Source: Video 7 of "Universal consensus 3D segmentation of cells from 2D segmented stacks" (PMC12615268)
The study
The authors develop u-Segment3D, which combines 2D cell outlines, drawn slice by slice through an image stack, into 3D cell objects without further training. They test it on many kinds of cells and tissues.

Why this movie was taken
It is a test on a stack with coarse depth sampling, where only x-y slices are used. The cells are MDA231 human breast carcinoma cells carrying a GFP vector, embedded in a collagen matrix (public Cell Tracking Challenge dataset Fluo-C3DL-MDA231, Olympus FluoView F1000 microscope). Slices were segmented with the pretrained Cellpose 'cyto' model. The panels are not explained; the left (grey) is presumably GFP fluorescence and the right the segmentation, one colour per object. Whether a colour follows the same cell over time is not stated. The opening label reads 'xy slice-by-slice, TP0', presumably the first time point. The dataset has 11 time points, 80 min apart; voxels are 1.242 x 1.242 x 6.0 µm. No clock or scale bar is visible in the frames checked, and movie frames need not equal time points.

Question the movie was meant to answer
How do 3D objects built from x-y slices alone compare with the cells in the fluorescence image, across slices and time points?

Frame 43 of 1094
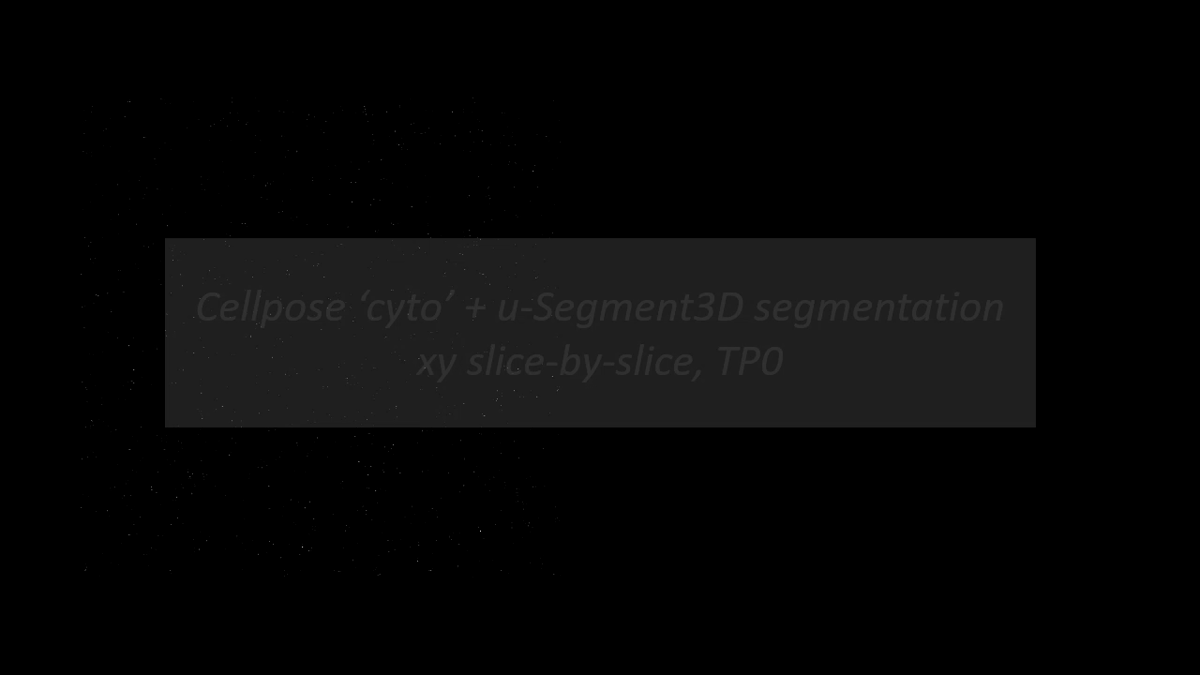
MDA231 cells are human breast carcinoma cells of a highly invasive, mesenchymal type. Here they sit in a collagen matrix and carry a GFP vector; if the GFP is unfused, as seems likely, it should fill the cytoplasm and outline the cell body and its thicker protrusions. In collagen gels generally, such cells pull on fibres through integrins and actomyosin, extend protrusions driven by actin assembly, and squeeze their nuclei through pores, so one cell can be long, branched and tilted through depth. That makes them a demanding test: with slices 6 µm apart, a rounded cell should span only a few planes, and a thin protrusion may appear in one or fall between two. The experiment asks whether outlines from separate x-y slices can be joined into whole cells without merging neighbours or cutting off protrusions.

No cell can be recognised yet. The GFP view holds only sparse, isolated specks, far too small for cell bodies and most likely detector noise, and the segmentation view has no objects. The plane probably lies at the edge of the stack, in collagen or beyond the cells, as a title marked TP0 begins to fade in. The empty segmentation agrees with the empty fluorescence, but says nothing yet about cell shape, health or movement.

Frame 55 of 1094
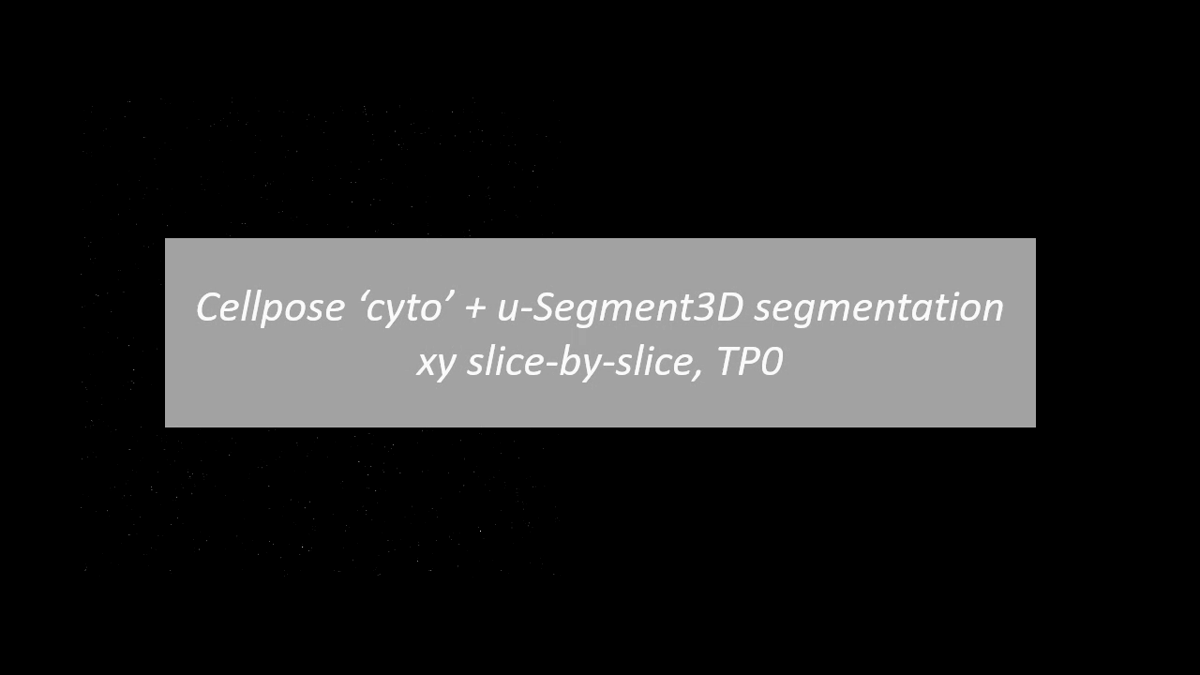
The MDA231 cells did not visibly change over this interval, and none can be recognised yet. The same sparse specks stay in the same places and at the same brightness in the GFP view, outside the title, while the segmentation stays empty. One plane is therefore being held under the title, with neither biological time nor depth advancing, and nothing here bears on GFP loss or bleaching. Because the specks are fixed in a held image, their persistence cannot tell detector noise from tiny GFP-containing fragments shed by cells.

The title has now come up in full, so this is the lead-in to the first stack. Whether the cells are rounded or elongated, and how far they reach through the collagen, must wait for planes that cut through them.

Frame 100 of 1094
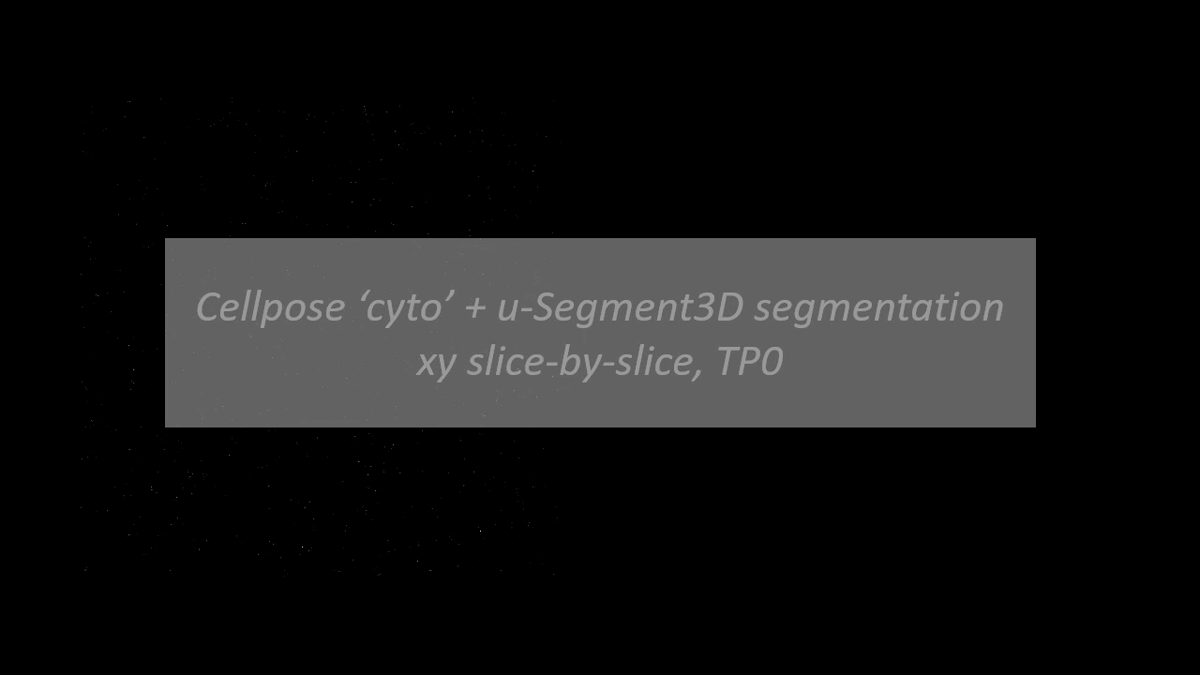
The MDA231 cells still did not visibly change, and no biological time or depth seems to have passed: the specks in the GFP view keep their places and the segmentation has no objects. The one gain is that the title is now fading out, so the part of the plane it covered begins to show through. Only more faint specks appear there, and no cell body or long protrusion, although a brightly GFP-filled cell should be visible through the thinning banner. This strengthens the earlier reading that the held plane misses the cell bodies, probably because it lies at the edge of the stack in collagen.

A weakly expressing cell or a very thin protrusion could still fall below the display contrast, so the plane is not proven to be free of cells. How the cells are shaped and anchored in the matrix remains open.

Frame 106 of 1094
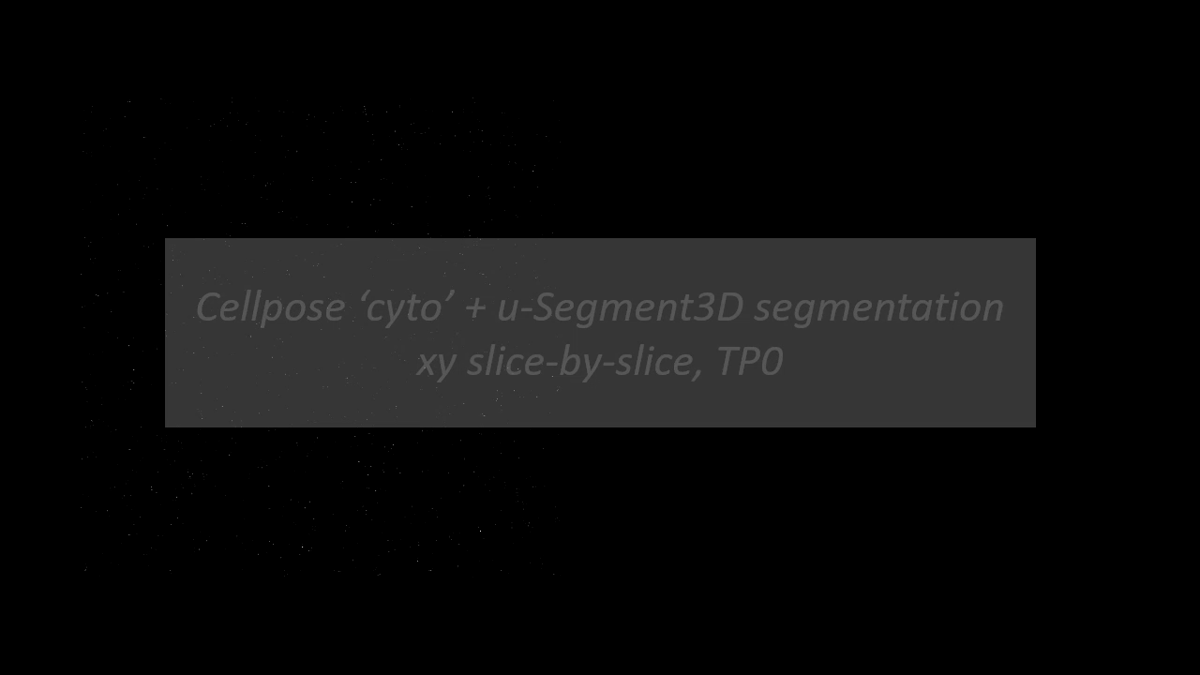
The MDA231 cells did not visibly change, and the held plane still shows no cell body or protrusion. As the title thins further, the middle of the GFP view becomes easier to judge, and it holds only the same fixed, isolated specks, while the segmentation remains empty. A cell with its cytoplasm full of GFP would cover a continuous patch many pixels wide, since each pixel is about 1.2 µm and a rounded carcinoma cell is typically 10 to 20 µm across. The specks have neither that size nor that continuity, so the plane probably passes through collagen or medium outside the cell layer.

The empty segmentation also shows that Cellpose did not turn these specks into false cells, a modest point in its favour. It does not yet test how outlines are joined through depth, which needs planes that cut through cells.

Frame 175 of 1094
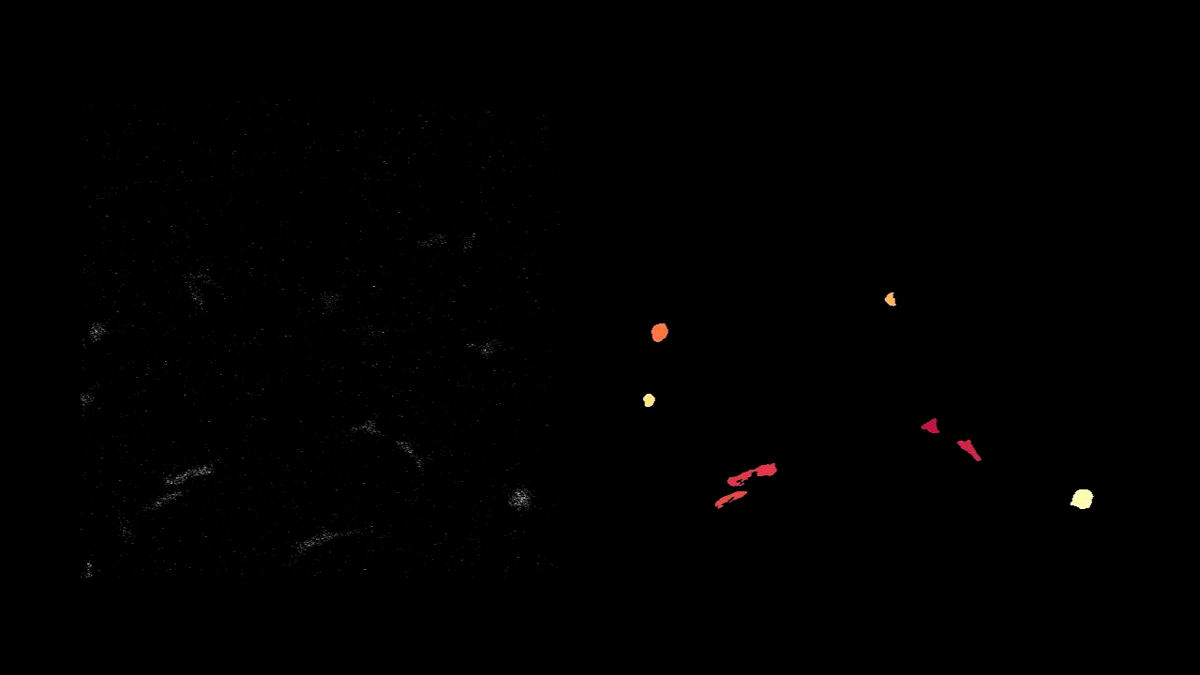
MDA231 cells now come into view as rounded bodies and spindles within the collagen. Most likely the plane has moved through depth into the cell layer at the first time point, rather than cells having migrated in; this supports the earlier reading that the held plane missed them. The GFP patches are grainy and dim, as if the plane grazes the cells or catches blur from a neighbouring slice. Compact patches could be rounded cells or cross-sections of cells tilted through depth, while the spindles suggest mesenchymal cells, probably stretched along collagen fibres, which are not imaged.

Segmentation recovers eight objects matching GFP patches, but leaves several faint patches and one clear spindle near the bottom without a mask. The elongated masks are ragged with gaps, probably reflecting sparse signal rather than real holes. The arc of two patches gets two similarly coloured pieces: either two cells, or one bent cell whose bridge lies in another plane. Neighbouring slices should decide.

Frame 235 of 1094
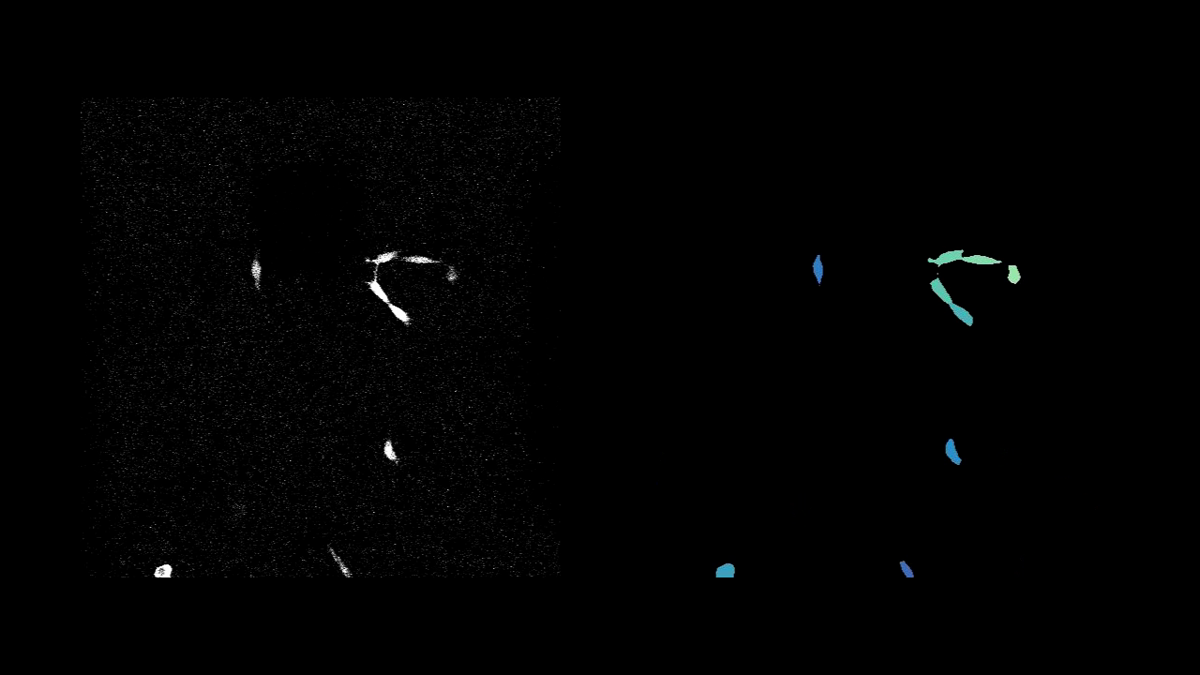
The scan moves deeper through the MDA231 cells, first crossing the fullest layer, with about fifteen masked objects, and then reaching a group of spindles linked end to end. Cells brighten, shrink and vanish in place, which fits a change of depth rather than migration. The compact cell near the right edge stays round through several views, favouring a rounded body over a tilted spindle, while the V-shaped group appears dim and then bright, so its arms lie nearly flat in this layer.

Each arm has two swellings joined by a narrow waist, and a faint GFP strand bridges the arms. These may be cells following one another along collagen, daughters still close after division, or bodies squeezed at pores; cytoplasmic GFP cannot show whether membranes separate them. The strand is mostly left out of the masks.

The spindle and faint patches that lacked masks gain them in the next planes, so those omissions mainly marked cell edges. The arc's two pieces keep separate masks, although a weak GFP thread nearly joins them in the brightest plane. A thin, faint GFP streak at the right border appears in only a few planes, shifting slightly from one to the next, and gets no mask; it could be a dim cell or protrusion.

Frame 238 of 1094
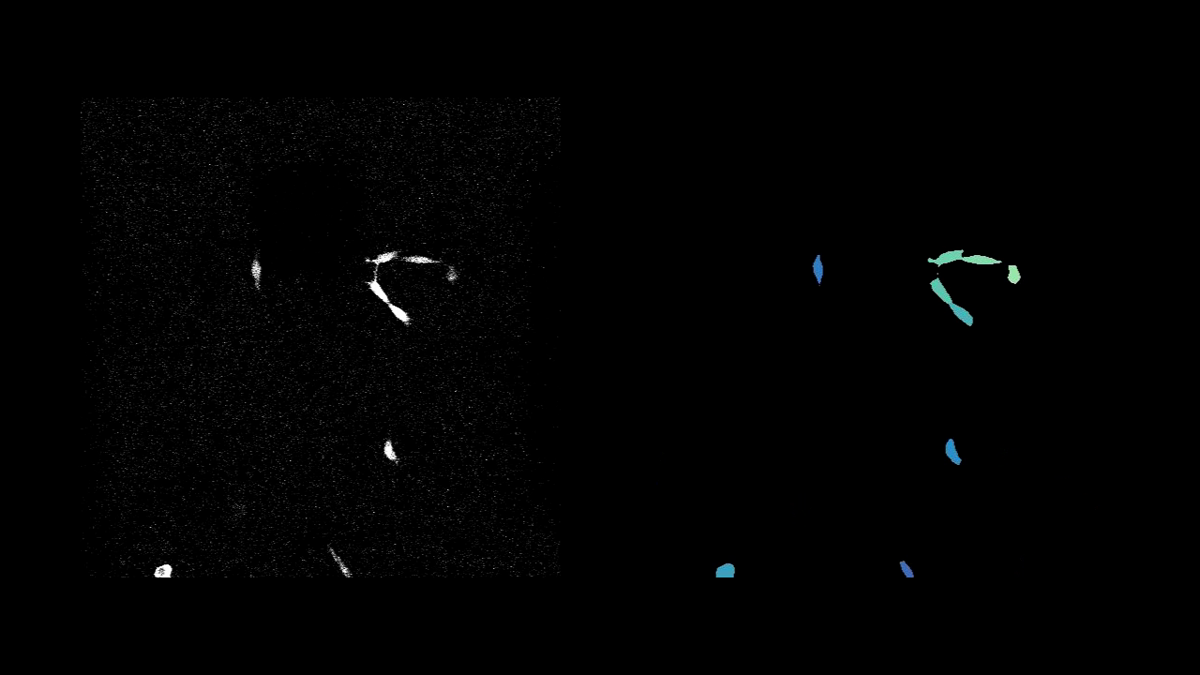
The MDA231 cells did not visibly change. Even the background specks keep their places, so this is the same optical plane held on screen, with no step in depth or time, and the unchanged spindle and linked group say nothing about how motile the cells are.

The held plane does show how the masks treat thin parts of cells. The isolated spindle has a bright, GFP-filled middle and a dim tapering tail, probably because little cytoplasm lies within the slice there. Its mask covers the body and drops much of the tail. The oblique spindle at the bottom of the field loses about half its visible length, so mask length here would underestimate how far these cells reach along the collagen.

The isolated spindle also borders a rounded region almost free of specks. That could be a gap in the gel, but a local shadow or background correction would look the same without labelled collagen.

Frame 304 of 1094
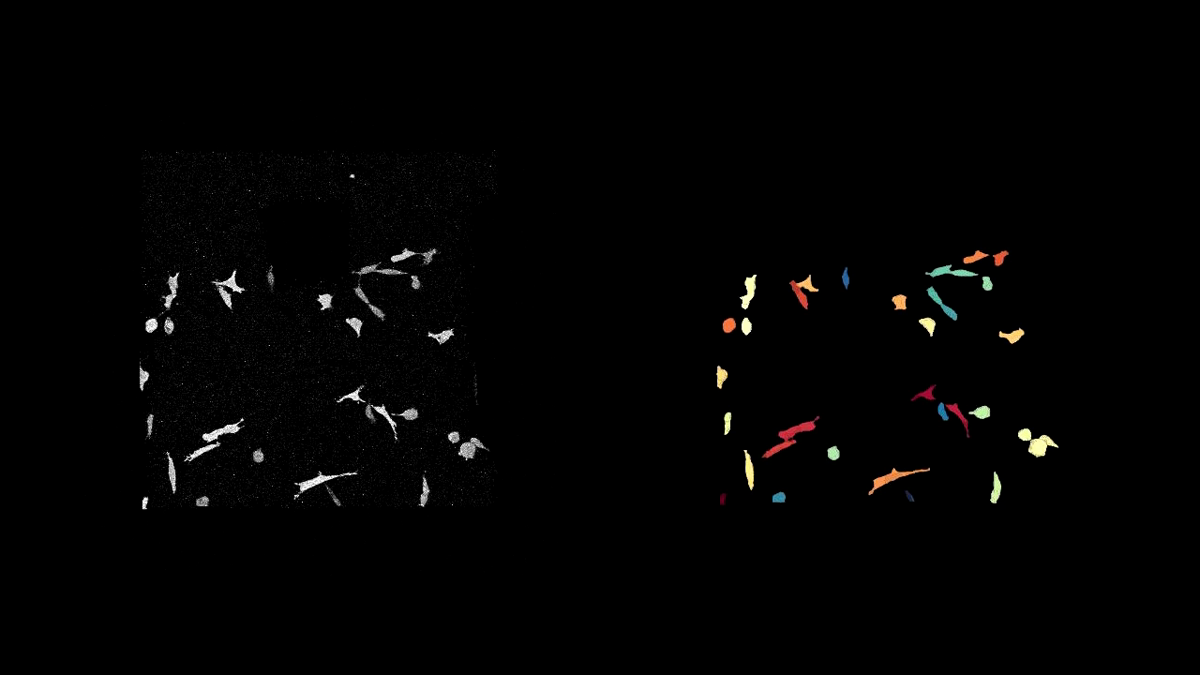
The MDA231 cells did not visibly move. The slice scan first leaves the cell layer: in the next plane the oblique spindle, the crescent and parts of the V-shaped group still hold GFP, but no object is masked, so segmentation trims the cells' deepest parts. After empty planes the movie most likely switches to a view combining all depths, since the isolated spindle, the V-shaped group and the crescent keep their shapes and spacing while roughly thirty cells now appear together. The population is mixed: compact rounded cells, slim spindles and branched cells with tapering protrusions, probably reflecting differences in spreading and adhesion to collagen, which is not imaged.

Cells that look adjacent may be separated in depth. The crescent lay in the earlier slice, whereas the elongated cell now beside it did not. Mask hue probably follows label order through the slices, so similar hues do not show shared identity or kinship. The cluster of two rounded cells and a tapering, wedge-shaped neighbour, like the paired spindles, remains uncertain as splits or merges.

The oblique spindle's mask still looks shorter than its GFP. The speck-free area, roughly 120 µm wide, has straight sides, which favours image processing or a field bleached by an earlier scan over a gap in the gel.

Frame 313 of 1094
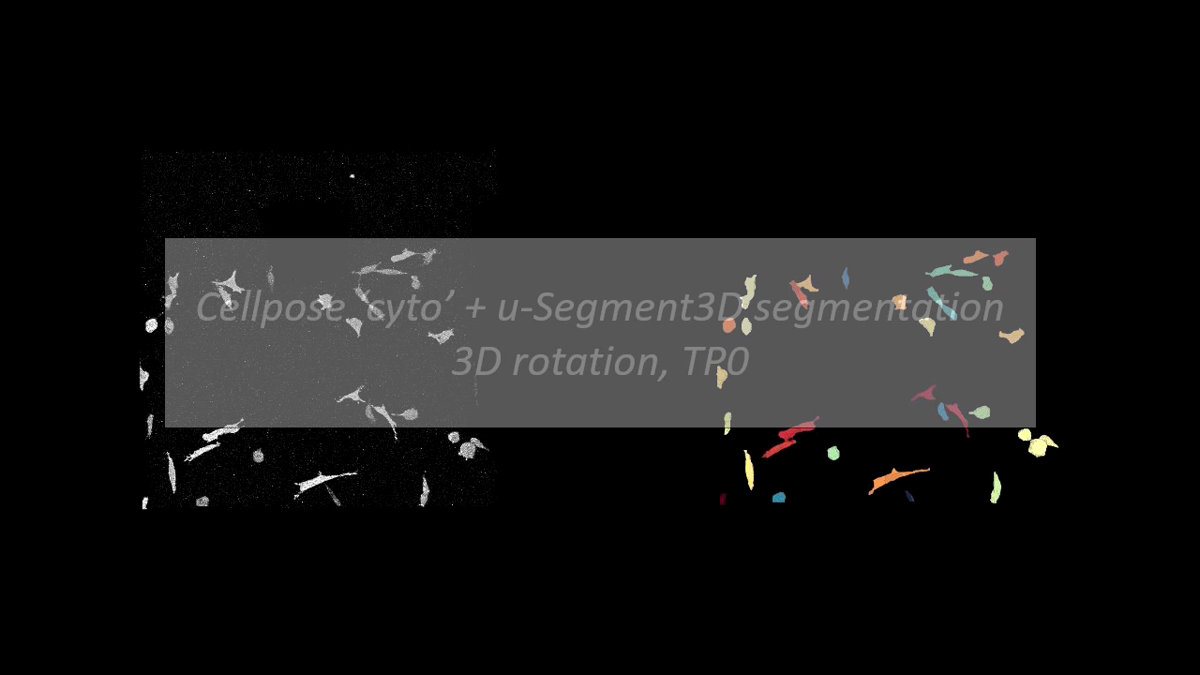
The MDA231 cells did not visibly change: every rounded body, spindle and branched cell keeps its place and outline, and their paling where the title overlies them is not a loss of GFP. The title, "3D rotation, TP0", supports the earlier reading that this view gathers all depths. It is probably the whole volume seen along the depth axis, still at the first time point, so shifts between cells as it turns will reflect viewpoint and depth rather than migration through collagen.

Rotation can address what this view cannot. The crescent-shaped cell and its elongated neighbour may separate in depth, the cluster of two rounded cells and a wedge-shaped one may pull apart, and a compact outline may prove to be a spindle seen end-on. Side-on shapes will need caution: slices are 6 µm apart, and confocal blur generally stretches cells in depth, so a rounded cell could look stepped or falsely elongated without being polarised that way.

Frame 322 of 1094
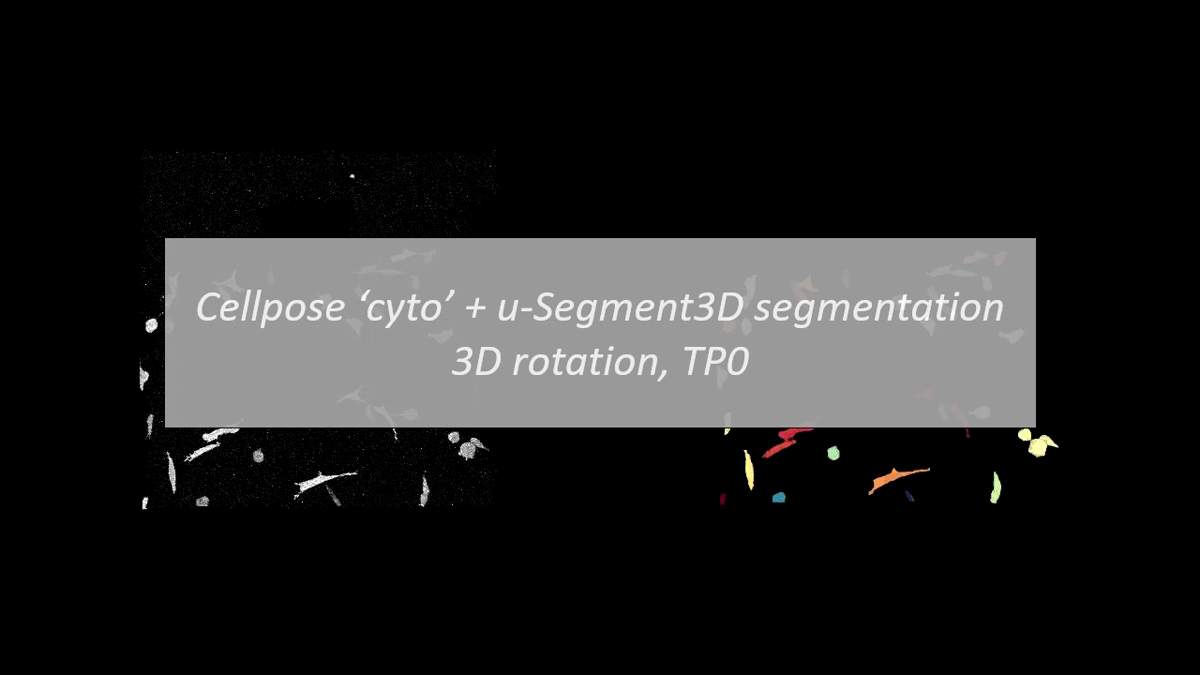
The MDA231 cells did not visibly change. The cells below the title keep their positions and outlines, and the whole-volume view has not begun to turn, so neither biological time nor viewpoint has advanced. The rest fade only because the title covers them, which says nothing about GFP expression or survival.

One relationship still in view is worth checking once rotation starts. The dim oblique spindle at the bottom of the field appears to run up to the underside of the long branched cell, yet its mask covers mainly the lower part and stops short of that neighbour. The two could be touching, perhaps sharing a collagen track, or could simply cross at different depths. If they separate as the view turns, the apparent contact comes from projection; if they stay together, the short mask may be hiding a real meeting point.

